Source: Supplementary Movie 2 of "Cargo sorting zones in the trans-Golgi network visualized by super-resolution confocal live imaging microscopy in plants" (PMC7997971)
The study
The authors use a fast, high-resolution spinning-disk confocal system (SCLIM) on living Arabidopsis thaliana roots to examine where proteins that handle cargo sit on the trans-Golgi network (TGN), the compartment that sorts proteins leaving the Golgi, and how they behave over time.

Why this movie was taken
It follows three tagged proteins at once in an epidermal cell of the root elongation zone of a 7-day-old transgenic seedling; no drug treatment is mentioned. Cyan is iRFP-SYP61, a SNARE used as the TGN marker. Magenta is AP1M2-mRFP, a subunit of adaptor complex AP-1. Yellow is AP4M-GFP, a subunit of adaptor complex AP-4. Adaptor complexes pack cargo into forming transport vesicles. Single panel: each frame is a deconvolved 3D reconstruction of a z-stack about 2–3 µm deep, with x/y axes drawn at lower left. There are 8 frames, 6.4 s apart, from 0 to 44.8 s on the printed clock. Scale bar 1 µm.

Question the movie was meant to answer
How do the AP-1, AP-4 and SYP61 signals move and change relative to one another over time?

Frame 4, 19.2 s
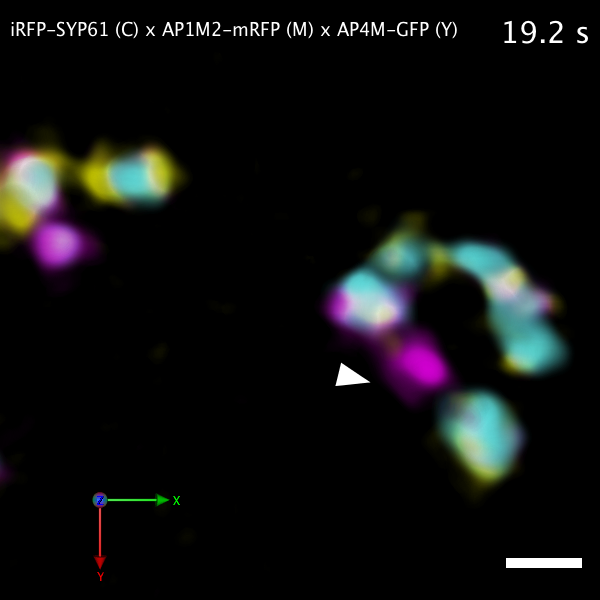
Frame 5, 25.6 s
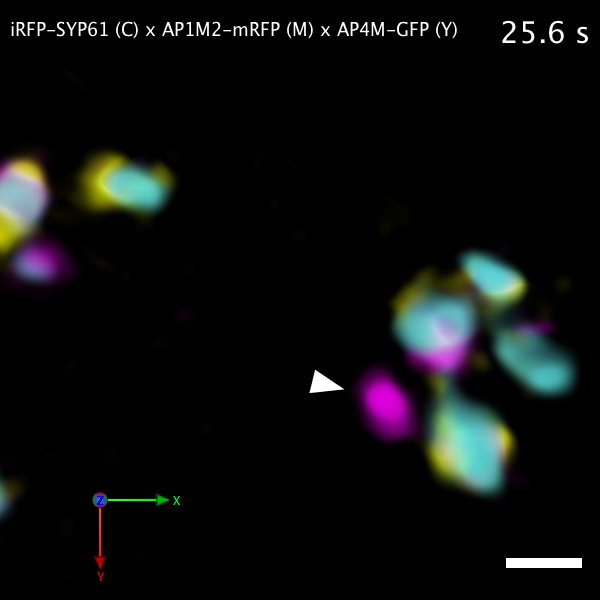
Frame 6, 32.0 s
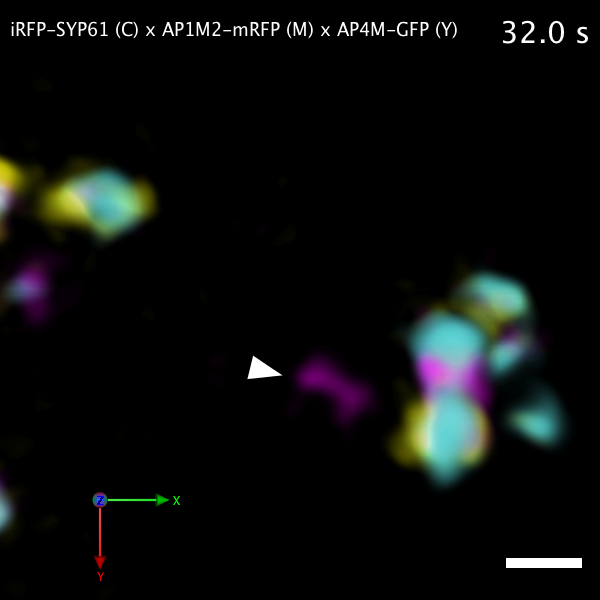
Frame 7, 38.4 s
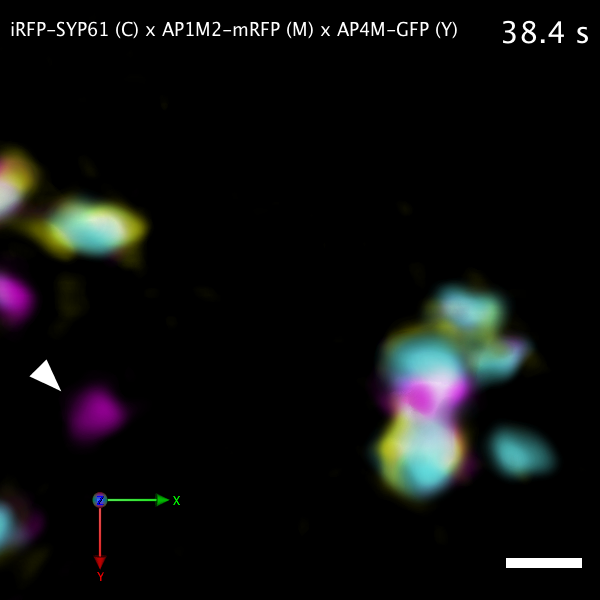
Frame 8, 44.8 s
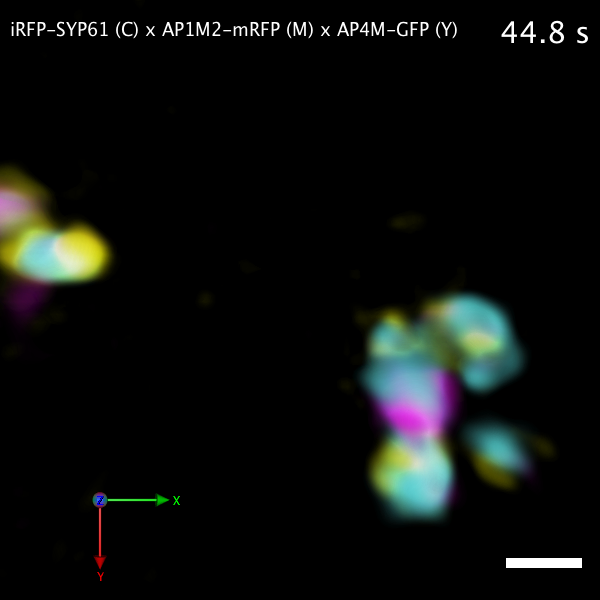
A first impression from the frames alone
AP-1 loss from the departing structure looks like one step during stretching, not gradual uncoating. According to the notes, AP-1 drops about 60% between 25.6 and 32.0 s, yet at 38.4 s it is still about half the earlier level. The signal therefore fell once and then held or slightly recovered, which argues against steady uncoating, and against a halving after 32.0 s. A chunk could have been shed as the band formed, with the rest running on. A cheaper explanation is that a body moving during the z-scan looks stretched and dim, or left the imaged depth in part.

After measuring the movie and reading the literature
Apparent sudden AP-1 loss is mostly display effect
In one filmed structure leaving the plant sorting compartment, the AP-1 label seems to fall by more than half in one step, but the authors' own graph of the same structure shows a dip of about a third, after most of the signal had already gone, so a sudden shedding of coat is not shown.

Raw volumes, single slices and time per stack, which would settle this claim, are not available. Everything below concerns one AP-1 body.

In the rendered movie its signal falls 58% between 25.6 and 32.0 s and is 51% of the earlier value at 38.4 s; a fixed region agrees. It is compact, then a thin two-lobed band, then compact again. The first reader described the picture correctly.

The picture is not a linear readout of protein. The authors plotted this structure in Fig. 4e. AP-1 there reads 1.00, 0.66, 0.36, 0.35, 0.24 and 0.27 from 6.4 to 38.4 s. The step at 32.0 s is a third, not 60%, and the last value is 77% of that at 25.6 s. About 84% of the fall is over by 19.2 s, when the body is still beside the TGN. So the claimed step is a late, minor part of the decline. No single conversion links render to plot: dim frames are exaggerated, bright ones compressed, and one Movie 4 frame moves the opposite way.

The cause of the remaining dip is untested. Motion during the z-scan is plausible: the band lies within 11 degrees of the incoming path, and the body then runs 3.1 µm in one interval. If scanning fills that interval, such speed would smear it by 0.5-1.2 µm. In one of four other movies, a clathrin body looks broken after a 2.9 µm step and compact in the next frame, while the authors' values rise from 0.87 to 0.98. Against motion, average speed up to 32.0 s was only 0.12 µm/s, and Movie 4 renders also dim by a quarter during slow steps. Its two pieces may be real. Only part of the AP-1 dip comes back.

Shedding is not excluded. The source paper shows a small AP-1 punctum leaving another detached structure. A low-threshold search found no substantial fragment here, but the render hides dim objects. Slow uncoating, partial exit from the stack and mistaken identity across the 3.1 µm jump also remain possible.

The trace is already in the paper, though its shape is not discussed. The nearest related result, shedding of ARF1 within 7-9 s in HeLa cells, concerns another protein. One-step AP-1 loss is therefore not supported. As a side note, Fig. 4a's 25.6 and 32.0 s labels appear swapped.

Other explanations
Contributors can coexist, so these do not sum to 100%.
1) A chunk of AP-1 shed near 32.0 s. FOR: two-lobed band; level afterwards 23% below 25.6 s in the plot; in Fig. 5a a small AP-1/VAMP721 punctum separates from another detached structure. AGAINST: at threshold 4, the only object found between the 32.0 s position and the 38.4 s body has a sum of 504, against 220,678 for the body. This is weak evidence: rendering suppresses dim objects, and a fragment could leave the depth or disperse. About 15%.
2) Gradual uncoating or dispersal. FOR: Fig. 6c clathrin on one detached TGN body falls fairly steadily over about 30 s. AGAINST: Fig. 4e has a plateau at 19.2-25.6 s and a small rise at the end. One low point cannot reject slow decline. About 25% as contributor.
3) Partial exit from the 2-3 µm stack. FOR: gives a reversible dip. AGAINST: nothing measurable; untestable here. About 25% as contributor.
4) A different body at 38.4 s. FOR: 3.1 µm jump in one gap, other AP-1 bodies at the left edge. AGAINST: the authors mark it as the same. About 15%.
5) Bleaching or frame-wide dimming. AGAINST: cluster red signal flat. Under 5%.

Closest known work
PMC7997971 (source, opened) is nearest: same event and same trace; its Fig. 6c also plots clathrin declining on a detached TGN body. Nothing in the trace itself is new; only the comparison of render with plot is added here.
PMC11567898 (opened, passages): in HeLa cells ARF1 compartments shed ARF1 over 7-9 s while maturing; clathrin moves with detaching tubules. Same theme, different organism and protein (ARF1, not AP-1).
PMC10996651 (opened, passages): AP-1 on tubular carriers leaving the HeLa Golgi; no loss kinetics in passages read.
PMC13491243 (opened, passages): Arabidopsis clathrin in late secretion; no AP-1 step loss in passages read.

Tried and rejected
Frame-wide dimming: rejected. Threshold choice: drop persists at 10-60. Contact with the cluster inflating 25.6 s: rejected, body stands alone with almost no green. One power law or gamma linking render to plot: rejected by bright frames and by Movie 4. Speed as a predictor of rendered dimming in Movie 4: not supported, slow steps also dim. Shed-fragment search at threshold 4: nothing substantial, but insensitive. Movie 5 segmentation picked up a fixed overlay object in every frame, not used. Raw voxels, slices, stack timing: not available.

